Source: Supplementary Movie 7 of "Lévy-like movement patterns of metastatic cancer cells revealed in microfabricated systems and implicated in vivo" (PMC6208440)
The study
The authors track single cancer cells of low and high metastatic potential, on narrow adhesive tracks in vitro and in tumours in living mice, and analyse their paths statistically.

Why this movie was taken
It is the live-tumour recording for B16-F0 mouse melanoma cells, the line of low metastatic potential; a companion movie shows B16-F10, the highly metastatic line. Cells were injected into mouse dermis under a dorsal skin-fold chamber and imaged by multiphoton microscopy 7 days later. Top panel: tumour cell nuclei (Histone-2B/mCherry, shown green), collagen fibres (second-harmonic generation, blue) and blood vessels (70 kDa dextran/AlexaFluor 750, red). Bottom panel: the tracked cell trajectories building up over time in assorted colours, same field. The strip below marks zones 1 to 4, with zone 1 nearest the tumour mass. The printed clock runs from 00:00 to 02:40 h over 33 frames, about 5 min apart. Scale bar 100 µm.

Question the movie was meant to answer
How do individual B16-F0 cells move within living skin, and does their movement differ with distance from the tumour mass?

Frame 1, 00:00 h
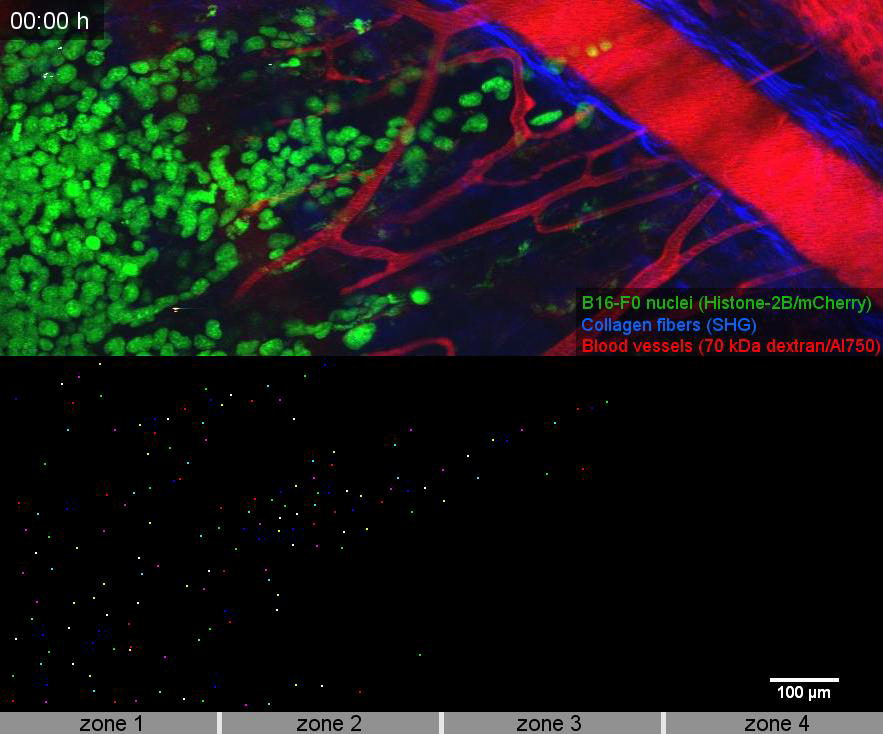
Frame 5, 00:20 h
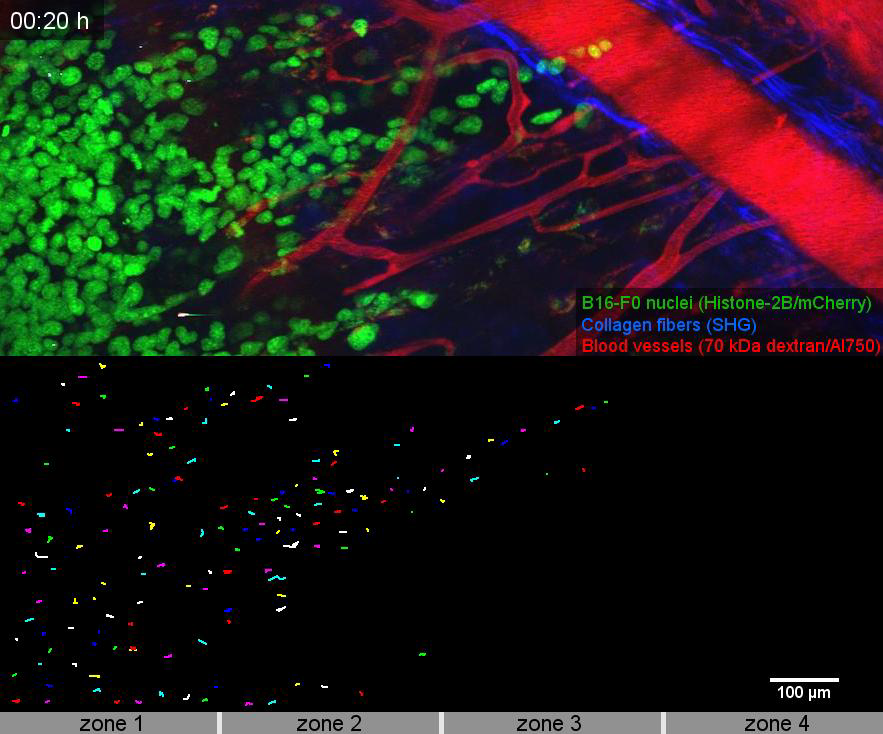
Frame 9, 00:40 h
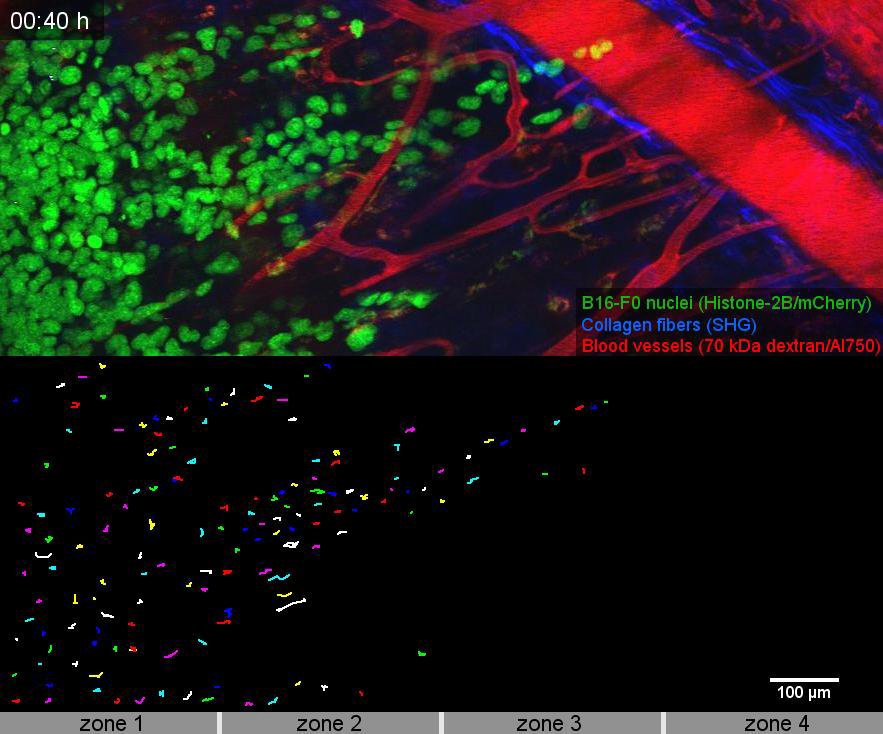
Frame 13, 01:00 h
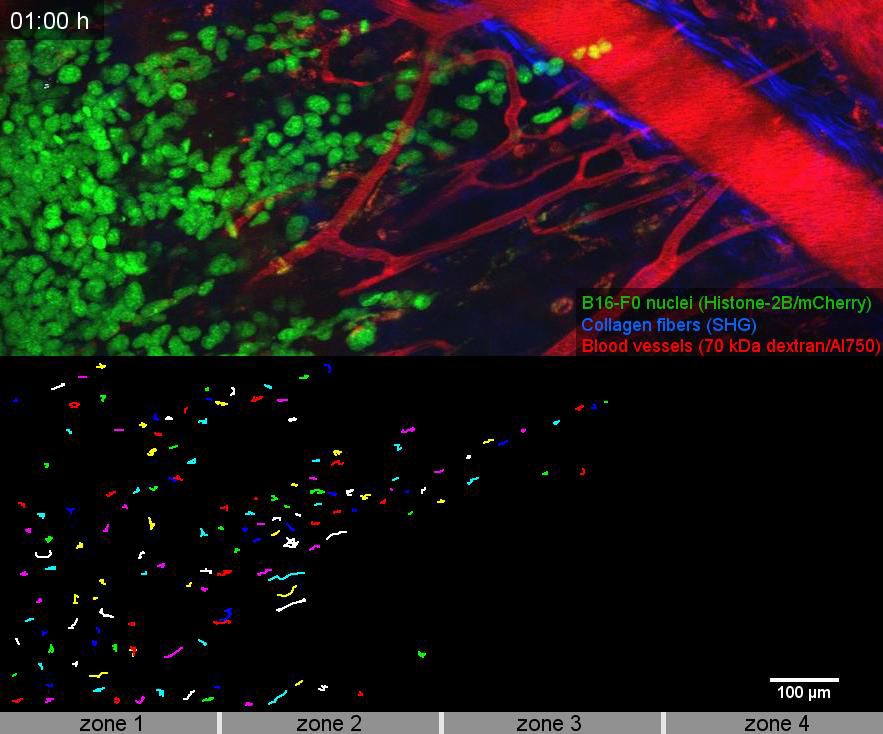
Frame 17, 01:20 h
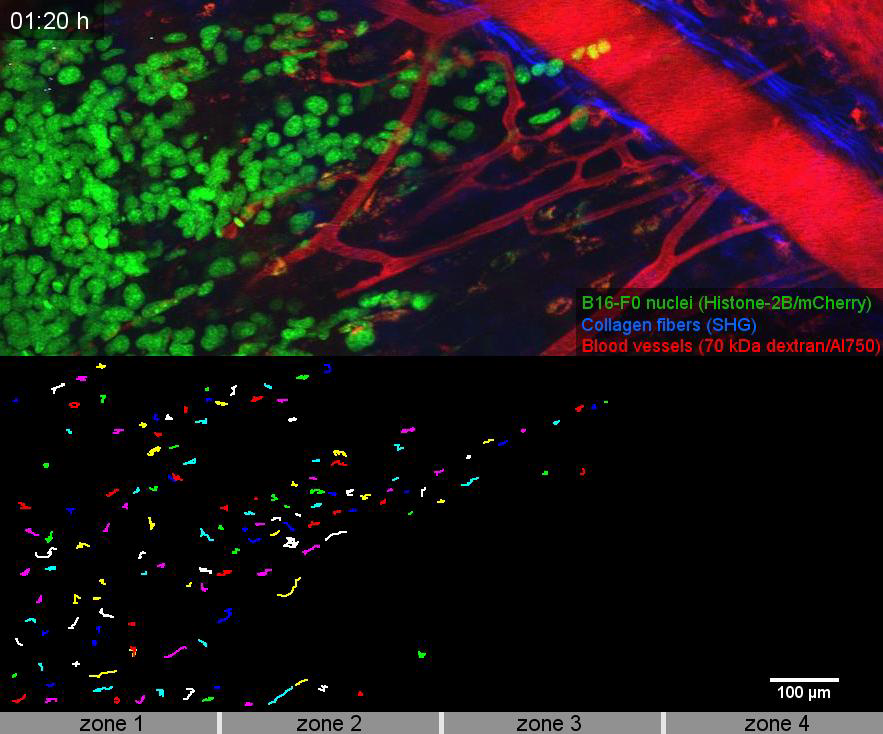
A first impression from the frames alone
Tissue between the tumour and the large vessel is drawn toward the mass while the large vessel holds still. The notes measured a 4-6 µm outward jump near the mass in the first step, then a slow inward drift to about 10-20 µm, without a consistent shift beyond the large vessel. The tissue between is therefore strained, and the raw trajectories mix cell motility with carriage by tissue. Inference: tumour or host-cell contractility may pull the matrix in; swelling or relaxation under the chamber could do the same. If active, the tumour is remodelling its surroundings faster than most of its cells migrate.

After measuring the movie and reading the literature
Skin vessels drift toward tumour; cause unknown
In one live recording the small blood vessels beside a mouse skin tumour slid about 7-10 micrometres towards the tumour in under three hours, while the large vessel next to them shifted slightly the other way; this movement is real and is present in the printed cell tracks, but nothing in the data tells a pull by the tumour from passive settling of the mounted skin.

The cause cannot be settled here: there is no tumour-free chamber, no inhibitor and no z-stack. What can be checked is whether the tissue moves, and how.

It does. In the B16-F0 movie 191 of 192 accepted vessel patches between tumour and large vessel move towards the tumour from frame 2 to 33, by about 11-14 px, steadily and with good matches. The large vessel is not quite still: its collagen sheath moves about 6 px the other way. The printed scale bar disagrees about 2.2-fold with the paper's 150 µm zones, and nuclear size and Fig. 3b favour the zones. The drift is then about 7-10 µm, half the first estimate. These are many overlapping patches from one field, not many animals.

The outward jump in the first step is an artefact. It changes sign at a straight vertical line near x=415 in every channel, and later steps on the two sides of it are decoupled, as in a mosaic of tiles. The seam does not make the slow drift, since its later steps cancel.

Is the tumour pulling? The displacement is about 10 px at the edge of the large vessel and flat for 300 px, and nuclei of the mass move only about 2 px. Collagen moves less inward than vessels in 22 of 31 co-located pairs, nuclei in 45 of 74, with 14 of 74 against. I read this as passive movement of the mounted skin, probably with slip between layers, but the layers are inferred, and a stiff sheet pulled as one would look similar. Against my reading, the B16-F10 movie also drifts towards its tumour, graded and largest at the mass, as a pull would be.

The printed tracks contain both the seam jump and the inward carriage, and I found no mention of drift correction in the parts I read. Raw, 12 of 12 zone-3 nuclei go inward; relative to vessels 9 of 12 go outward. Yet the effect on the motion exponents is small: none in zone 2 and a fall from 1.30 to 1.18 in zone 3 with 12 cells. An earlier, larger effect came from added noise. I cannot say that the published zone comparison is wrong.

Gel drawn towards tumour spheroids, contractile tumour stroma and sample drift are known. What remains is a measured, uneven drift of the vessel bed in two live fields, of unknown cause.

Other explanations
1. Tumour or host-cell contractility pulls the tissue in: about 20%. For: 2 of 2 movies towards the tumour; graded in Movie 8; a stiff sheet could be pulled as a block. Against: plateau with a step at the large vessel; mass nuclei -2 px and sheath moving away in Movie 7. No perturbation exists.
2. Swelling or leak-related tissue change: about 15%. For: dextran-bright extravascular spots build up in both movies. Against: the large vessel's two sides move together, so it does not widen; tissue volume not measured.
3. Stage motion or stitching alone for the slow drift: about 3%. A rigid shift cannot give opposite motion in one tile; later seam steps sum to -0.6 px. 
4. Focus change through slanted vessels alone: about 2%. Forks keep shape and move together, though focus does seem to change.

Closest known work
Nearest opened: PMC11069407, collagen gel contracts towards glioblastoma spheroids before migration, strain decaying with distance. Same: inward matrix motion beside a tumour mass. Differs: in vitro; Movie 7 is a plateau, Movie 8 is nearer to it.
PMC10618488 (opened): fibroblast capsules actively compress cancer cells; recoil after laser cuts in tumour slices, reduced by blebbistatin. Differs: ex vivo and fast, no hours-long drift in intact skin.
PMC10022679 (opened): sample drift prevents accurate quantification; global 3D correction. Differs: no relative motion within the field.
PMC11355451, PMC5506728: abstracts only. What is left as new: a measured, non-uniform drift of the vessel bed towards the tumour in two live skin fields, present in the printed tracks of Movie 7. Nothing on its cause.

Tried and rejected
My first drift subtraction lowered the exponents (zone 2 1.32 to 1.20, zone 3 1.30 to 1.01) but raised the one-step MSD (1.07 to 1.57; 0.95 to 1.43), so it added noise, which itself lowers the exponent. With a smooth drift zone 2 does not change (1.32 to 1.36, difference interval -0.12 to 0.07) and zone 3 falls only from 1.30 to 1.18 (raw minus corrected 0.02 to 0.23, n=12). My raw values (zone 1 1.28, zone 3 1.30) also disagree with the paper's 1.03 and 0.99, so they are not a re-analysis of it.
The first matching pass clipped at 12 px and was replaced. The far-side capillary value (-13.7, +8.2) px was dropped because its end changes focus. The brightness edge at x about 112 has no motion step. Only 274 of 759 vessel, 320 of 782 nuclear and 241 of 749 SHG patches passed the match threshold.

